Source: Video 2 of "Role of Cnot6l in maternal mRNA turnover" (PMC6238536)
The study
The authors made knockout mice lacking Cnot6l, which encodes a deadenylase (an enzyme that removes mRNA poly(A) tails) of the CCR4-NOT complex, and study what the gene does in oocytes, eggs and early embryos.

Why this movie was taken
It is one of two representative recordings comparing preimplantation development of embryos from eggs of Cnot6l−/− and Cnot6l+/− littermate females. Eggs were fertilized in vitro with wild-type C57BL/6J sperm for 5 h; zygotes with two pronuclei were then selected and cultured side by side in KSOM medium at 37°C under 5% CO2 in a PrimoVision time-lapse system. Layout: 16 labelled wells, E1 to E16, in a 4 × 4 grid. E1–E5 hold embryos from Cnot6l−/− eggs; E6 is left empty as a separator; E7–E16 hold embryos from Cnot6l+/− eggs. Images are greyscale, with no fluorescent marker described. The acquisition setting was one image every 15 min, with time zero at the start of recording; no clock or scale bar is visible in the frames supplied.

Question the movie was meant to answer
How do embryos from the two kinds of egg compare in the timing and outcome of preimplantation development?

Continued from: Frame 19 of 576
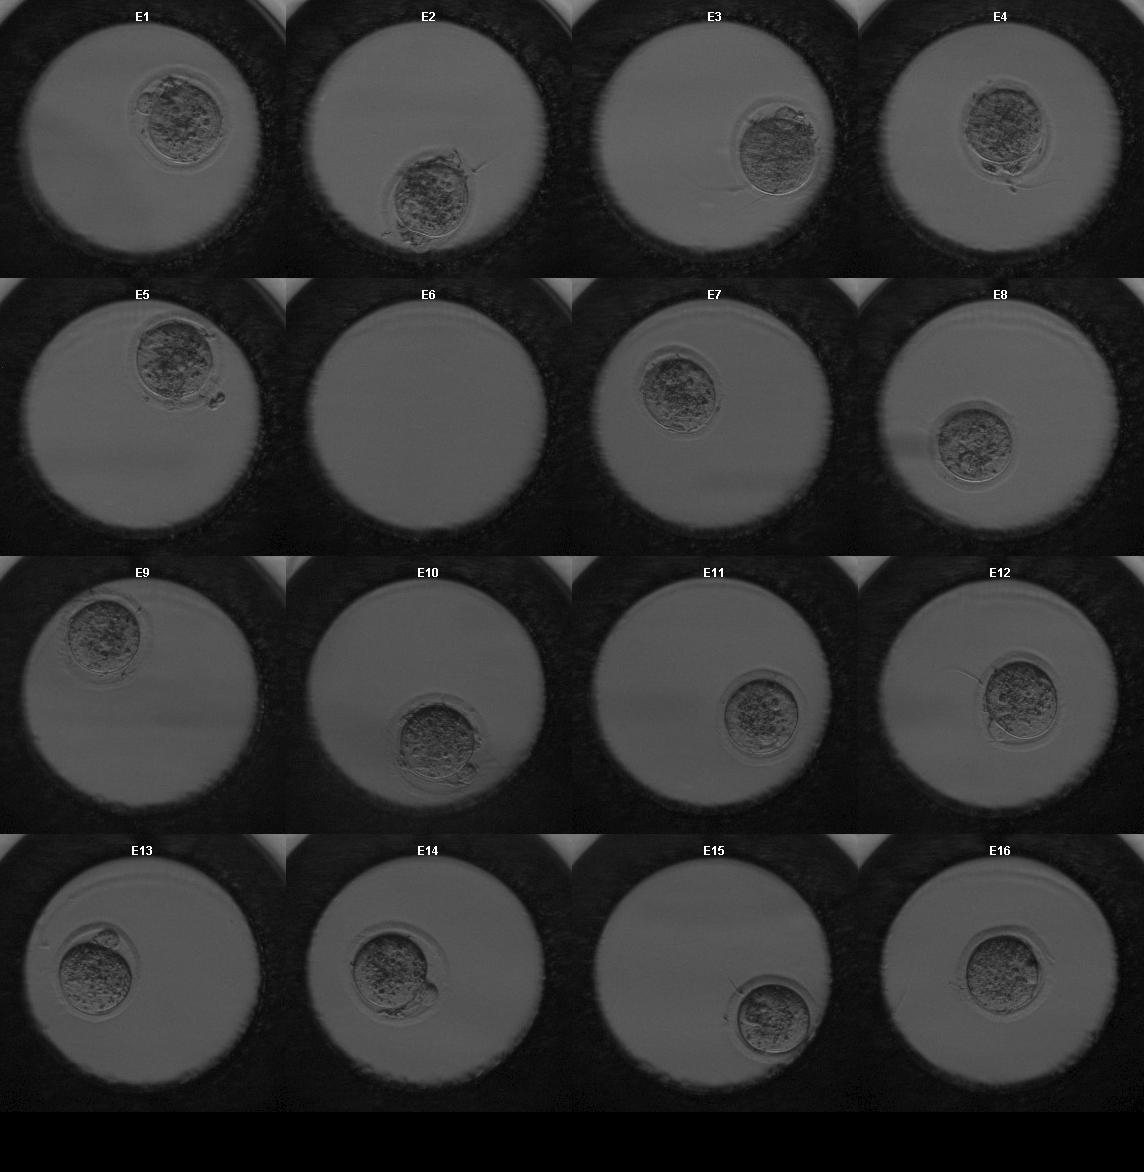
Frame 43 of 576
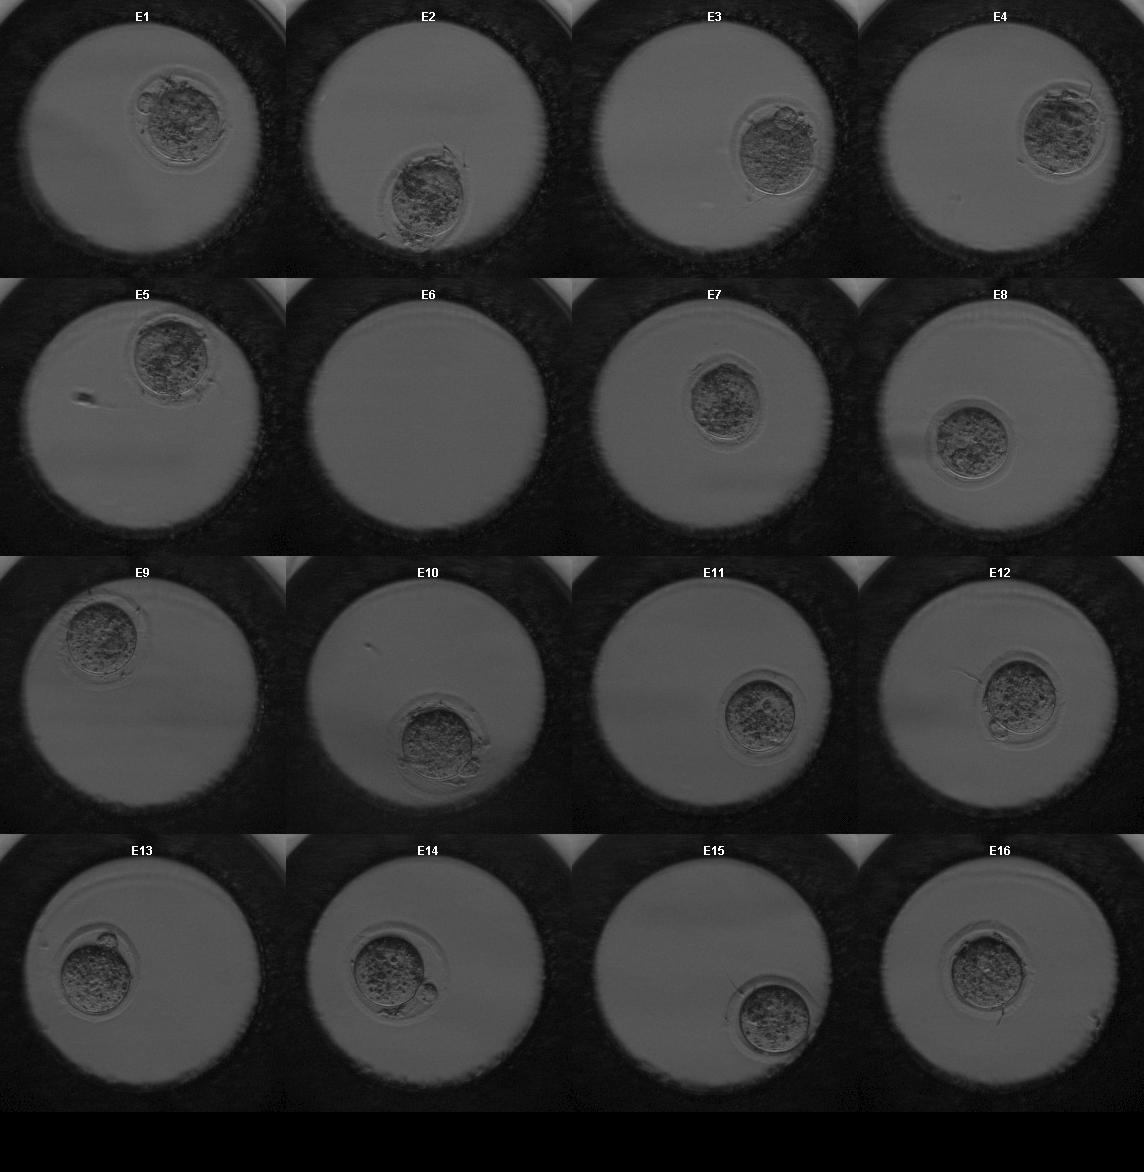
All 15 embryos are still in the first cell cycle about 10.5 h into recording. With more than 15 h since insemination, most are probably past DNA replication and nearing mitosis. No cleavage furrow has formed, so *Cnot6l−/−* and *Cnot6l+/−* eggs remain in step.

What has changed is that the force moving the embryos has faded. E7 and E16 make their last clear moves at about 6 h and E4 at about 7 h, after which all stay nearly still. Sperm running out of energy or detaching would explain this, though E4 stops where it meets the wall and may also be lodged there. Loose material supports some detachment: a clump leaves E5's zona at about 5.5 h and hangs free in the well, free filaments lie in E16's well, and another appears apart from E10.

E7 stays oval while hardly moving, without constricting, so it probably has an oval shape seen side-on. E8's round, rimmed body settles in its lower half and is still there at the end of the interval. A body that holds its place once rolling has stopped could be a pronucleus or a polar body lying over the cell; its fate as mitosis approaches should help decide.

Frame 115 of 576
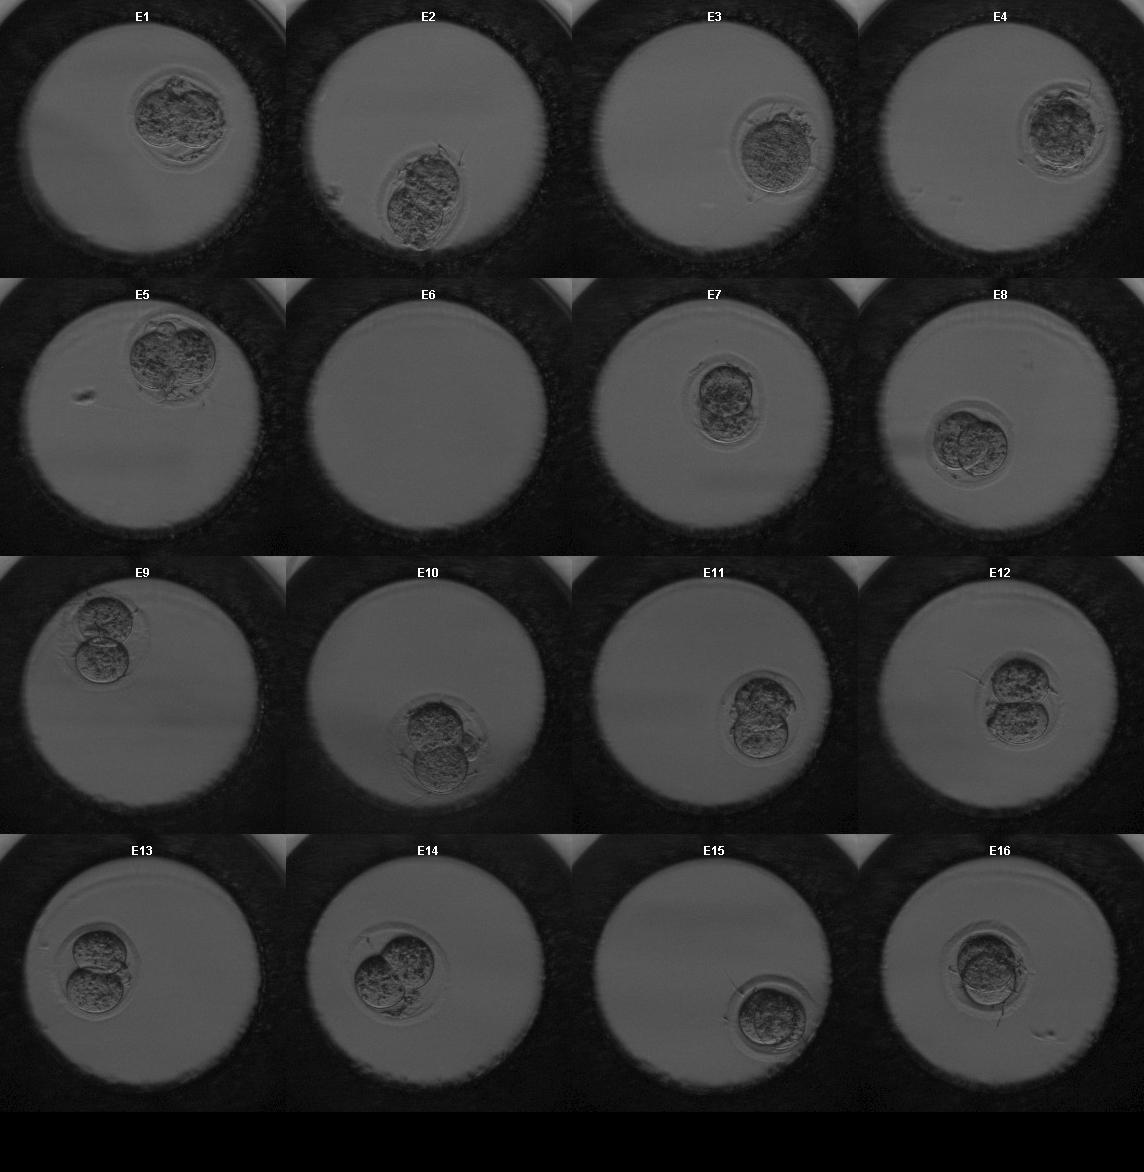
Most embryos have made their first cleavage and entered the long two-cell stage. All 15 are still single cells 13.5 h into recording. E9 divides first, at about 14.25 h; by 16.5 h ten have split or are splitting, including E1, E2 and E5 from *Cnot6l−/−* eggs, and E16 and E11 follow at about 17.5 and 19 h. The cleaved knockout-derived embryos, at 16.25–16.75 h, are therefore not visibly late. E3 remains one cell; E4 draws back from its zona and changes shape at about 17.5 h without forming daughters, and E15, which reshapes at about 15.25 h, could be a two-cell embryo seen end-on. Failure looks commoner among E1–E5, but five embryos are too few to blame lost CNOT6L.

No second division follows by 28.5 h. In mouse embryos this pause normally includes the main wave of embryonic transcription and continued maternal mRNA clearance, probably under way here but not visible. E13's daughters shift from oblique to stacked soon after dividing, probably rotating inside the zona.

Pronuclear breakdown probably shows before some of these divisions. In E8 a pale central zone and the rim of its round body fade together at about 13.5 h, nearly 3 h before its furrow; elsewhere breakdown precedes cleavage by 2–2.5 h (PMC7138947). E11 keeps a pale zone with a dark central spot, like a pronucleus with its nucleolus, until at least 15 h and divides last.

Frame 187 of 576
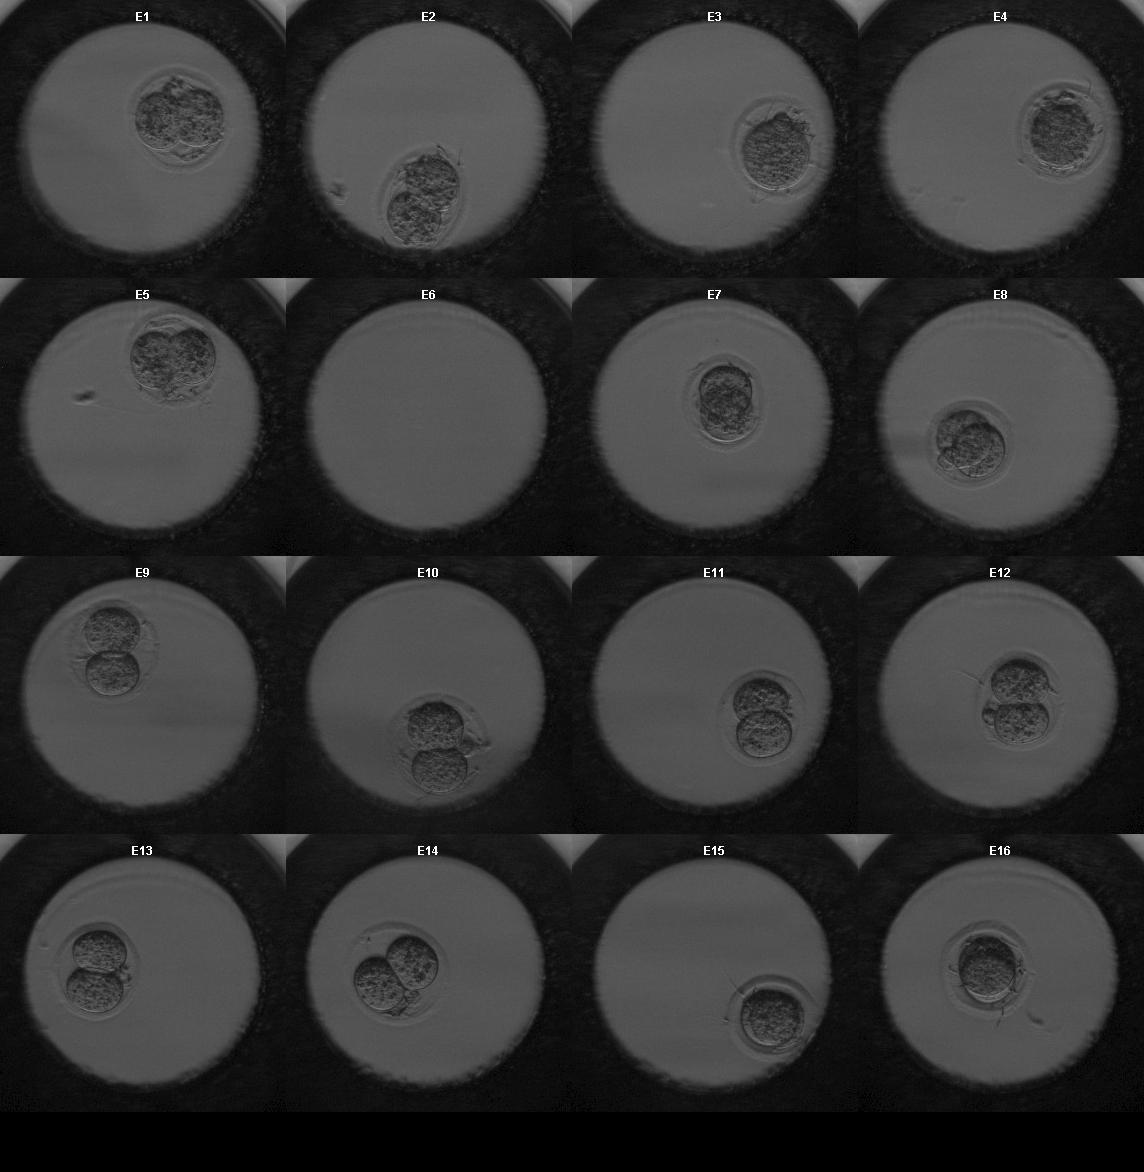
The two-cell embryos are still held in their second cell cycle at 46.5 h. E1, E2 and E5 from *Cnot6l−/−* eggs and at least nine *Cnot6l+/−*-derived embryos keep two daughters, and none visibly divides again over these 18 hours. Taking the interval as 15 min, the ten that cleaved first have paused for about 30 h, whereas mouse embryos usually make their second cleavage about 20 h after the first. The pause I called normal now looks prolonged, but the clock itself deserves caution. First cleavage was also late on it, at least 19–24 h after insemination, against roughly 15.5–18 h in other cultures (PMC10646084). Either the whole culture is slow, from strain, medium or delayed embryonic genome activation, or the true interval is shorter than 15 min. Comparing embryos side by side is safe in either case, and because both groups share the pause, lost maternal CNOT6L is unlikely to be its main cause.

E3 and E4 gain no clear daughters and look arrested; E15 remains ambiguous. E9 drifts inward from the wall during the first six hours, then settles. E8's daughters overlap more by the end, probably through rotation, since no third cell appears.

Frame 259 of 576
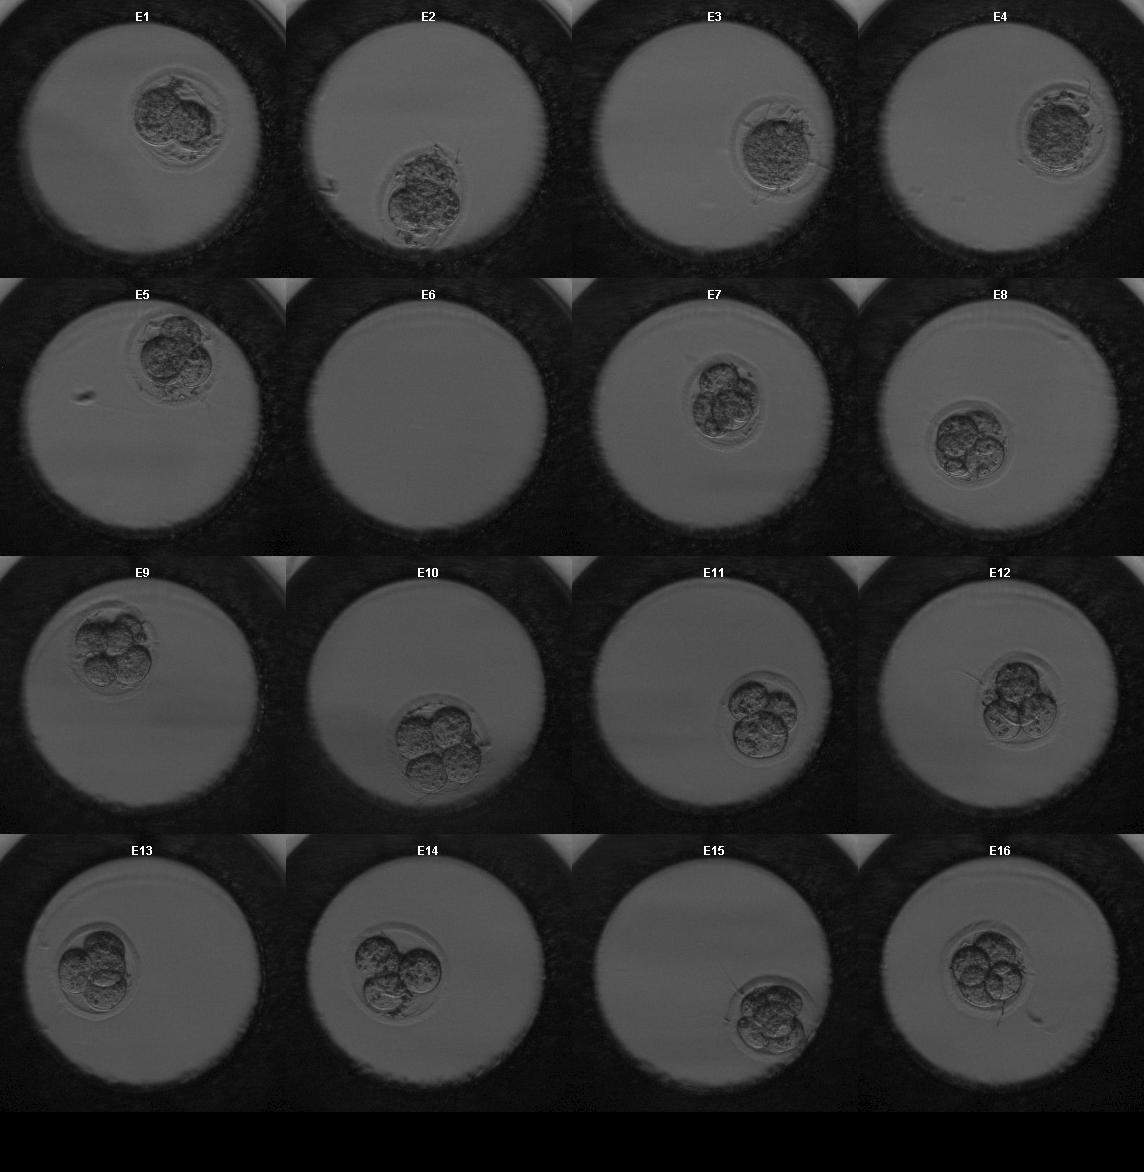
The two-cell pause ends, so it was not a permanent block. In mouse embryos, progress beyond two cells depends on embryonic transcription, so the dividing embryos have probably activated enough of their genome. E9's daughters divide at about 47 and 48 h and E13, E14 and E15 divide by 49.5 h, E15 proving to be a two-cell embryo seen end-on. E10 follows at about 50.5 h, E7 and E8 by 52.5 h, E12 at about 54 h and E16 at about 55.25 h. E10 passes from three to four cells as its blastomeres divide 4 h apart. By 64.5 h E9 and E15 have begun the third cleavage.

Among *Cnot6l−/−*-derived embryos, E2 divides at about 50.25 h, alongside E10 and ahead of several heterozygote-derived embryos. E5 follows at about 57 h, while E1 reshapes but still shows only two cells and E3 and E4 remain single cells. Lateness is therefore not uniform after loss of maternal CNOT6L: one embryo keeps pace, one lags slightly and one strongly. Imperfect mRNA clearance could vary in its effect from egg to egg, but the heterozygote-derived E11 is also slow, reaching three visible cells only at about 63.5 h, and the sample is small.

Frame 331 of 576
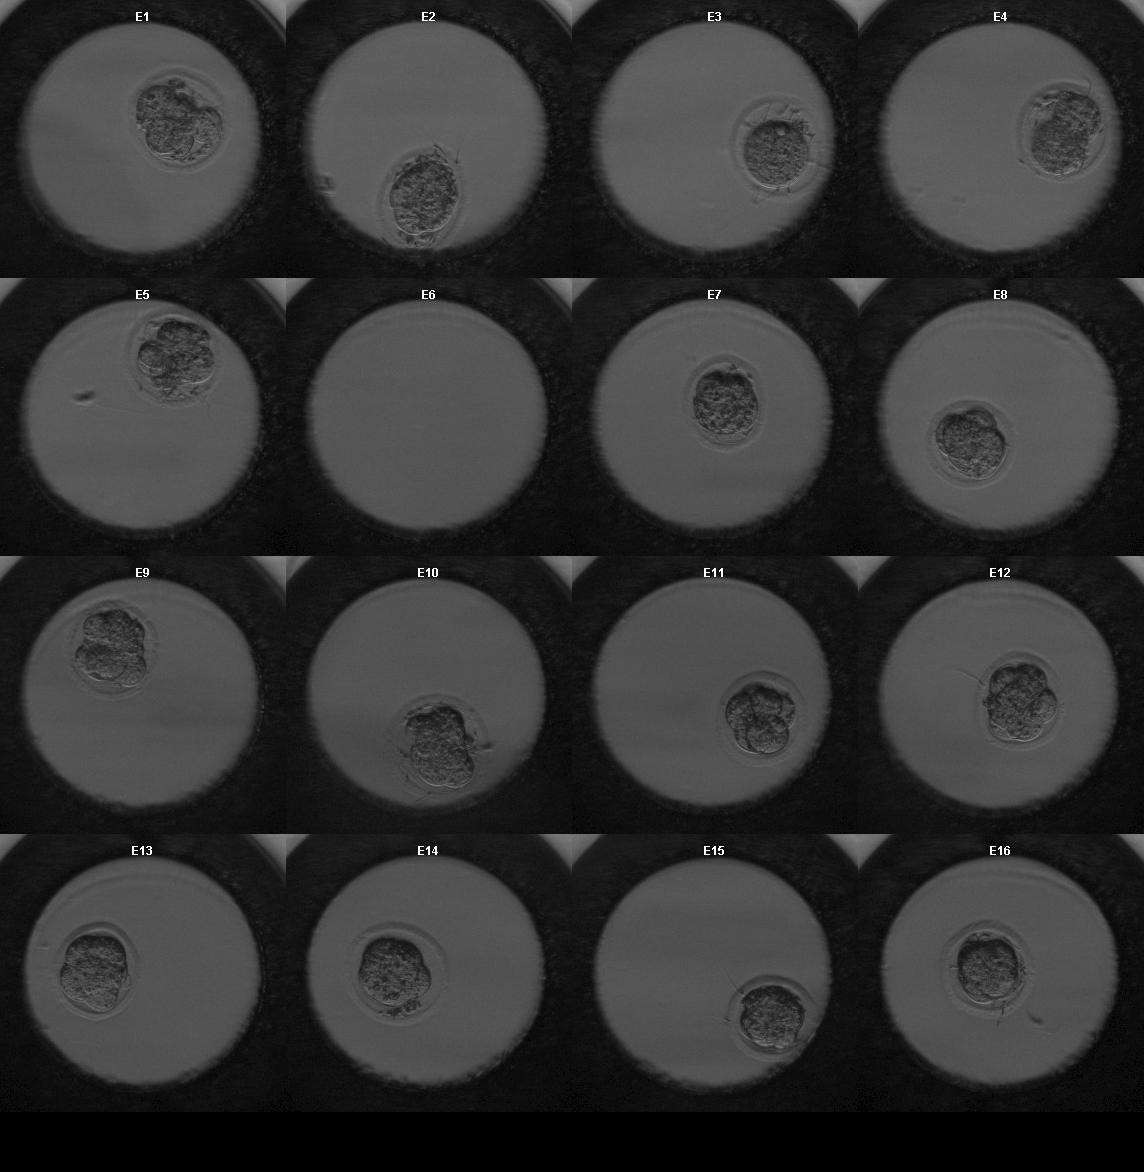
Most embryos add cells and then compact. In mouse embryos, actomyosin tension and E-cadherin adhesion flatten blastomeres together around the eight-cell stage, while apical–basal polarity prepares the outer cells for trophectoderm. E14 shows this well: its large round cells become many smaller ones by 70.5 h, their borders flatten by 76.5 h, and the mass is nearly smooth by 82.5 h. E7, E13, E15 and E16 also compact, while E8, E10 and E12 stay lobed and E11 lags with distinct cells. E9 flattens by 76.5 h but bulges from about 77.75 h and is still lobed at 82.5 h; E15 loosens at about 79 h and closes again by 82 h. Dividing cells that round up and loosen their contacts could explain both.

The unexpected event is in E4: this *Cnot6l−/−*-derived zygote, single until 72.75 h, splits into two large, similar daughters at 73 h, more than 50 h after most embryos made that division. It was delayed rather than arrested. Two even daughters fit late cytokinesis better than fragmentation, though nuclei cannot be seen. E1 divides again only at about 72 h. E5 adds cells from about 78 h and stays lobed, E2 becomes a tight mass by 82.5 h, and E3 stays one cell. Most of this group therefore leans later, with E2 in step.

